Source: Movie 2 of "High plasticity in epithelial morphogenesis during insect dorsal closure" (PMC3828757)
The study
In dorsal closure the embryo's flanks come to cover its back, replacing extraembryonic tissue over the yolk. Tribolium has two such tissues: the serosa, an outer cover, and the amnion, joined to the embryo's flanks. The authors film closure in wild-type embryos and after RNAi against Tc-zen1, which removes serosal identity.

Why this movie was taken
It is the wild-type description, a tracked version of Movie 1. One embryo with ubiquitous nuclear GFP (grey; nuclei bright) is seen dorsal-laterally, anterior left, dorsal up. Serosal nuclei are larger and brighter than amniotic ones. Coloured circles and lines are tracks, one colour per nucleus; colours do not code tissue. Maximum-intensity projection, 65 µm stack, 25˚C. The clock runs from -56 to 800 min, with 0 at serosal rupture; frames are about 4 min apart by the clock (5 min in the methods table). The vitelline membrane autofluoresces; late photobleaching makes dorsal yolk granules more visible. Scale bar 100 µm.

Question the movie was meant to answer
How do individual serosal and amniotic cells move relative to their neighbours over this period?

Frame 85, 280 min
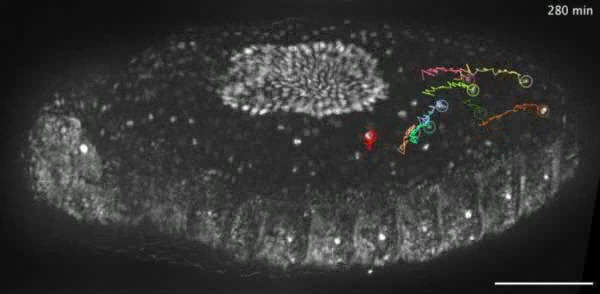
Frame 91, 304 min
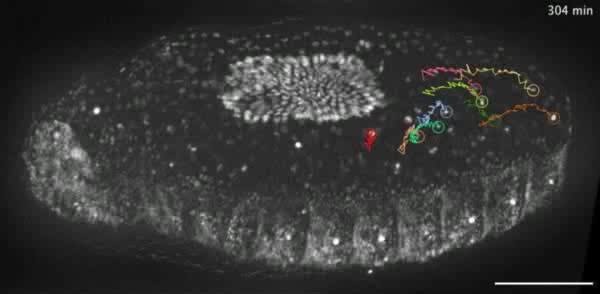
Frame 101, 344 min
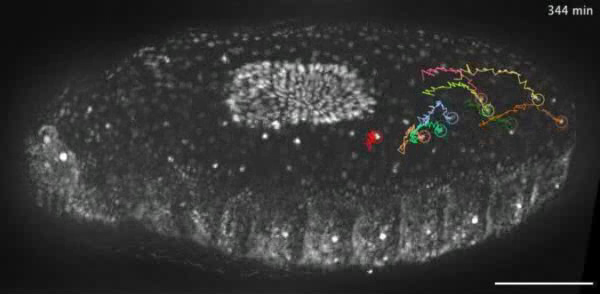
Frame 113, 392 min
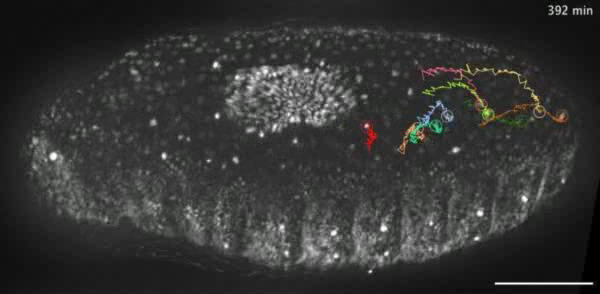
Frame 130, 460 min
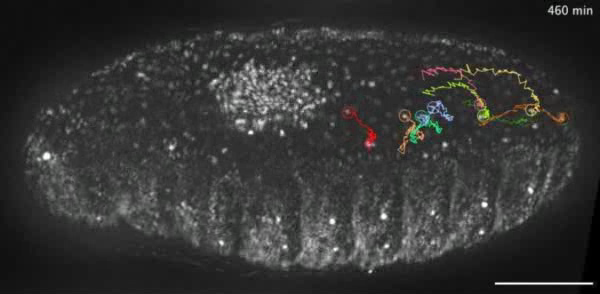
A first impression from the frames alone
The end of the twitch coincides with a switch to steady forward traction on the tissue behind the disc. Until about 340 min the small nuclei behind the disc drift rearward while the serosal rear edge jogs back and forth. Once the twitch fades, the rear margin advances evenly, and the tracked bright nucleus and nearest small nuclei reverse to move forward and dorsally. Displacement falls with distance from the disc, as in an attached, stretching sheet. The timing is seen; the link is inference. It suggests a mechanical transition, for example from slack or slipping amnion to taut amnion that damps the oscillation. Forward yolk flow or pulling tissue ahead of the disc could also do it.

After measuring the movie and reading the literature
Bright objects, not the dim sheet, turn forward
In one beetle embryo, as the rhythmic twitching of the back dies away, 8 of 9 bright objects just behind the shrinking serosa move forward while none of 26 dim nuclei around them does, so the tissue behind the disc is not one sheet being pulled forward.

First, what could not be tested: these are single-channel projections, so neither depth nor tissue identity can be measured, and the main result did not clearly repeat in a second embryo.

The first reader saw the back's twitch fade, the serosal disc's rear margin advance smoothly, and the tissue behind turn forward, and suggested a slack amnion becoming taut. I tested this on Movie 1, the same film without overlays.

The fade is real but gradual: beat amplitude behind the disc falls about tenfold from frames 78-85 to 102-109, and the flank fades too. The margin already advances from about frames 81-85.

The turn is real for one population only. In frames 105-126, within about 150 px of the disc, 8 of 9 bright spots move forward (median -0.44 px per frame) and 0 of 26 dim nuclei does (+0.49), in the same distance bins. Bright tracks pass dim ones, and a colour-coded projection shows it. Dim neighbours shift 4.7 px relative to each other over 16 frames, bright against dim 18.2 px. One attached sheet cannot do both.

There are limits. Other windows include a few forward dim nuclei, 2 of 34 farther back. Dim nuclei shift forward briefly around a disc lurch at frames 127-133. Bright spots far back never clearly reverse, and near ones later go rearward again. Only 4 of 8 bright tracked nuclei reverse.

I infer that the dim sheet is amnion, since the paper says amniotic nuclei are small and hard to detect, and that the bright objects lie in or on the yolk. Flow toward the sinking disc is a guess: bright spots ahead of the disc lag toward it relative to dim nuclei but still move away from it.

This may matter because 8 of 9 circled nuclei are bright-class, and they underlie Fig. 2F and Fig. S1D-E, read by the authors as amniotic rearrangement. The authors may be right if the bright nuclei are amnion.

The timing link does not generalise. In Movie 3 beats are mostly gone by 165-285 min but the turn comes at about 325-405 min, with the flank; in Tc-zen1 RNAi the shift follows beat loss although there is no serosa. That resembles the anteriorward shift the paper reports. Counterflow was mixed in both films: bright-dim slip exceeded dim-dim in 4 of 7 and 4 of 6 windows.

The paper leaves open whether serosa and amnion are attached or slide. Hilbrant et al. later described their separation into two dorsal organs, which fits sliding. I found no report of the counterflow in passages read. The original z-stacks would decide it.

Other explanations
1. Taut attached amnion pulled forward (first reader). For: bright spots nearer the margin move faster; the dim sheet's rearward speed is least near the margin. Against: dim nuclei in the same bins go the other way (0 of 26 forward), and margin advance precedes full beat loss. A taut sheet below or beside the dim one is not excluded. About 7%.
2. Global anteriorward postural shift (source paper). For: seen in Movie 3 and, without serosa, Movie 6, flank included. Against for this window: the flank averages -0.06 to +0.02 px/frame at f110-125 while dim nuclei go rearward. About 5%.
3. Bright spots are true amnion and dim nuclei another layer, such as epidermis. For: the authors, who know the tissue, track bright spots as amnion. Against: dim nuclei fill the surface up to the disc and move coherently. No marker test available. About 20%.
4. Bright spots are rounded, dying or shed amniotic or serosal cells. For: bright nuclei lie at the disc rim. Untested. About 15%, overlapping the best explanation.
5. Drift, focus or tracking artefact. Opposed motions in the same frames exclude drift; no repeated frames at the threshold used. Below 3%.

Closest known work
PMC3828757 (source, opened): nearest. Same embryo and tracks, waves then smooth phase, serosa sinking amid amnion. Left as new: opposite motion of 8 of 9 bright and 26 of 26 dim nuclei in one window, and that 8 of 9 circled nuclei are of the bright kind.
PMC4786423 (Hilbrant et al. 2016, opened by passages): amnion and serosa form a bilayer, withdraw together and separate into two dorsal organs in degeneration; consistent with uncoupling. Differs: no bright/dim counterflow in passages read.
PMC4117572 (opened by passages): early cortical yolk globules sink back; serosal cells keep neighbours. Differs: earlier stage.
PMC11274815 (opened by passages): small amniotic nuclear size is an inherent feature; compatible with dim = amnion.
PMC6231767 (not opened; search opening only): Megaselia serosa decouples from yolk sac, a related kind of decoupling.

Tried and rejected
Patch correlation alone mixes the populations and seems to support the reader: the near-rear patch moves -0.2 to -0.5 px/frame at f102-125. Counterflow in other embryos was tested and not established. Movie 3: bright-dim slip exceeded dim-dim at f27-39, f33-45, f45-57 and f51-63 but not at f21-31, f39-51 and f61-76. Movie 6: exceeded in four windows, not at f66-76 or f113-121. In Movie 3 behind the disc, f37-48 gave dim +0.05 (n=7) and bright -0.61 (3 of 4 forward), but f49-60 gave the reverse, dim -0.03 (7 of 13 forward) and bright +0.10 (4 of 9). Phase-correlation script failed. Dim nuclei could not be followed before about f82, so their earlier motion, and hence whether they ever reversed earlier, is unknown. Some bright rim spots may be serosal. Not run: depth, amnion marker, yolk-granule tracking, laser cuts; none is possible on these projections.

